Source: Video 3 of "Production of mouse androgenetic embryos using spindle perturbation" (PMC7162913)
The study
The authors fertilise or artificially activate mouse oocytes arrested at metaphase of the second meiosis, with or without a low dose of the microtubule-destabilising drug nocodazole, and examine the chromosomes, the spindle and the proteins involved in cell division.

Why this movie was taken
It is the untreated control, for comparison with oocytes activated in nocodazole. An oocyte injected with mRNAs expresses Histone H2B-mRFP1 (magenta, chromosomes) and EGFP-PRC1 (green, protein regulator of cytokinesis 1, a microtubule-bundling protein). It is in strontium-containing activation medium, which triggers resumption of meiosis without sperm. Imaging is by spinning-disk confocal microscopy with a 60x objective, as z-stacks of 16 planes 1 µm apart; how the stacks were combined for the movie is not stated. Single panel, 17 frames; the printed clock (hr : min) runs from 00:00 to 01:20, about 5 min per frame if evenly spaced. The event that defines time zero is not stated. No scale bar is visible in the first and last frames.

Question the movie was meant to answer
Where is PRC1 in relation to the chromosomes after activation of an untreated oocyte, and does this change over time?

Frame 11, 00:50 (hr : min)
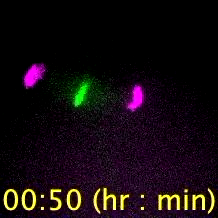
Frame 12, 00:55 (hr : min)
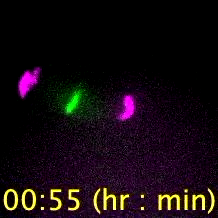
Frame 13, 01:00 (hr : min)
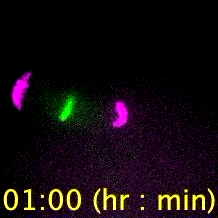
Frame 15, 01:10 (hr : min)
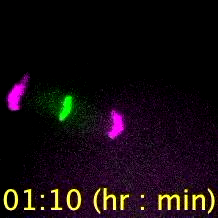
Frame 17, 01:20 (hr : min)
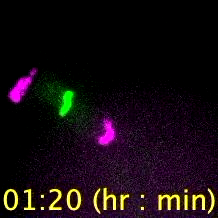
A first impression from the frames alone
The spindle behaves like a hinge: after about 00:55 the retained half swings almost alone and the bend at the midzone reverses. I estimated by eye, in the image plane, the direction from the PRC1 plate to each chromatid set. From about 00:35 to 01:00 the two halves meet at a steady bend of roughly 13-17°, with the plate on the inward side. From 01:00 to 01:20 the outer half stays within a few degrees of one direction, while the retained half turns roughly 30°. The bend passes through straight near 01:10 and ends at a similar size in the opposite sense. The in-plane turning of the late movie is therefore mostly retained chromatin sinking about a nearly fixed midzone. Rolling of the whole egg turns both halves equally and cannot bend the spindle. The notes report the plate's offset and lag, but not that one half pivots alone. Inference: force probably acts on the retained half, from cytoplasm or cortex, while the furrow or polar body cortex holds the outer half and midzone.

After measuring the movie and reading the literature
Bend in one egg's dividing spindle flips sides
In one of three control mouse eggs, as the second polar body is ejected, the chromosome-separating spindle first tilts as a whole and then mainly its egg-side half swings further inward, so that its slight bend appears to flip from one side to the other.

When a mouse egg ejects its second polar body, the spindle turns from lying along the cortex to pointing inward. The first reader proposed that in this egg the turn is hinged: late on the retained half swings almost alone and the bend at the PRC1 plate reverses.

Limits first. The reversal is seen in 1 of 3 control eggs, in projection, and three-dimensional tracking cannot be done from the movie. The two other controls do not repeat it: the tubulin egg arches outward at every sampled time after separation, and the anillin egg goes from slightly outward to inward, with the outer arm turning most. Neither labels PRC1. A rigid bent body free to roll also fits the arms of frames 12-17.

The observation itself is solid in the image plane. The bend is -18.6 deg at 00:55, crosses zero between 01:05 and 01:10 and reaches +21.0 deg at 01:20, with about 1 deg of method error. The plate's own tilt, measured without chromatin, follows the outer arm (rms 3.6 deg) and not the retained arm (rms 16.5 deg). Against the egg outline, both halves tilt together by about 33 and 27 deg from 00:35 to 00:55; then the outer half gains 2 deg and the retained half 41 deg. The midzone is not a fixed pivot: plate and outer set rise 8-10 px while the retained set falls about 12 px.

Depth differences cannot bend a line. Whole-egg roll is unlikely because outer and retained sets change distance from the egg centre in opposite senses. Roll of the spindle on its own axis is the live rival: it needs 114 deg at a true bend of 22 deg, or strongly unequal, strongly tilted arms, which the constant plate shape does not suggest. I put real shape change at about 0.7.

The early inward bend is expected. Published work has the furrow pushing the central spindle inward against chromatids held at the cortex, and its model includes slight bending as observed; a one-sided then two-sided furrow is also described. The late outward bend could come from a neck that holds plate and outer half while the retained side moves in, or simply from closure of the neck. The cause is untested: no membrane, actin or flow is labelled.

The source paper prints both bend states in Fig. 3e at 50 and 80 min without comment, and its model draws a straight spindle.

Judgement: a well-measured detail in one egg, extending known spindle rotation; not shown to be general. Z-stacks of several PRC1 eggs would decide.

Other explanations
1. Axial roll of an already bent, rigid spindle (about 20%). The first reader dismissed rolling; a rigid body fits frames 12-17. For: chi2 0.4 at true bend 22 deg. Against: that fit needs 114 deg of roll in 25 min; fits with bend >=32 deg need arms of 96 px against 56 px or more unequal and 44-67 deg of out-of-plane tilt, which a plate staying 12.7-13.6 px by 27.6-29.1 px does not suggest. Over frames 8-17 the rigid fit is worse (chi2 15-23, 8 dof), but spindle shortening could do that.
2. Whole-egg roll carrying the spindle (about 3%). Roll about the chord should change the outer and retained distances from the egg centre in the same sense; outer goes 1.33 to 1.56 R, retained 0.76 to 0.70 R (errors of several hundredths).
3. In-plane egg rotation or drift: present (plate azimuth about 32 deg from frame 8 to 17), cannot alter a bend. Excluded as sole cause.
4. Different depths of three collinear objects: excluded, a straight line projects straight.
5. Segmentation, saturation, chromatin shape (about 3%): settings agree to about 1 deg; saturated pixels a minority.
6. Neck and ring closure move plate and outer half outward, with no special force on the retained half (about 25%). Supported by their 8-10 px rise. Not separable here from inward force.

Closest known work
PMC8448345 (PLoS Biol 2021; opened, passages read) is nearest. Same: activated mouse eggs; furrow pushes the central spindle inward while chromatids are held at the cortex; model lets the spindle 'slightly bend, as observed in experiments', deflection being midpoint distance from the inter-chromatid line, i.e. the early inward bend here. Reports late collapse of the inner protrusion and distinct late flows. Differs: rotation is one angle from two DNA clusters; no half-by-half angle or reversal of deflection in the passages read. Left as new: the outward late bend, and a plate that stays square to the outer half.
PMC3179692 (Cell Div 2011; opened). Same: unilateral furrow plus cap protrusion rotates the spindle, then bilateral furrow at the neck; one pole dragged by the cap, the other in cytoplasm. Differs: no bend or half angles found.
PMC7341875 (opened, passages): midzone displacement, mainly meiosis I; no anaphase II bending found.
PMC6168559, PMC10775986 (abstracts only): post-anaphase spindle migration in mouse meiosis I; spindle bending in C. elegans.
The flow-driven rotation study cited as reference 32 in PMC8448345 was not found in the searches and not read.

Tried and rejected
Results against the reading:
- Rigid-body fit: arms of frames 12-17 are fitted by a rigid bent body. An earlier argument that constant arm lengths oppose rolling is therefore weak and is dropped; only plate shape and size of the required roll remain.
- Video 4 (anillin, mirrored): slight outward bend (-1 to -19 deg) in frames 9-16, then inward, +6 to +39 deg, in frames 17-25: opposite order. There the outer arm turns most (about 150 to 101 deg, frames 16-25). Anillin marks ring and cortex and nuclei form, so not a clean counterexample.
- Video 1 left (tubulin): middle outward in all five samples after separation (bend +4 to +18), never inward; 9-min sampling.
- Outer arm and plate move in the image during frames 12-17.
Also: free-radius egg circles had median residuals up to 7 px and were replaced by fixed-radius fits. Early centre depth there is uncertain by up to 16 px.

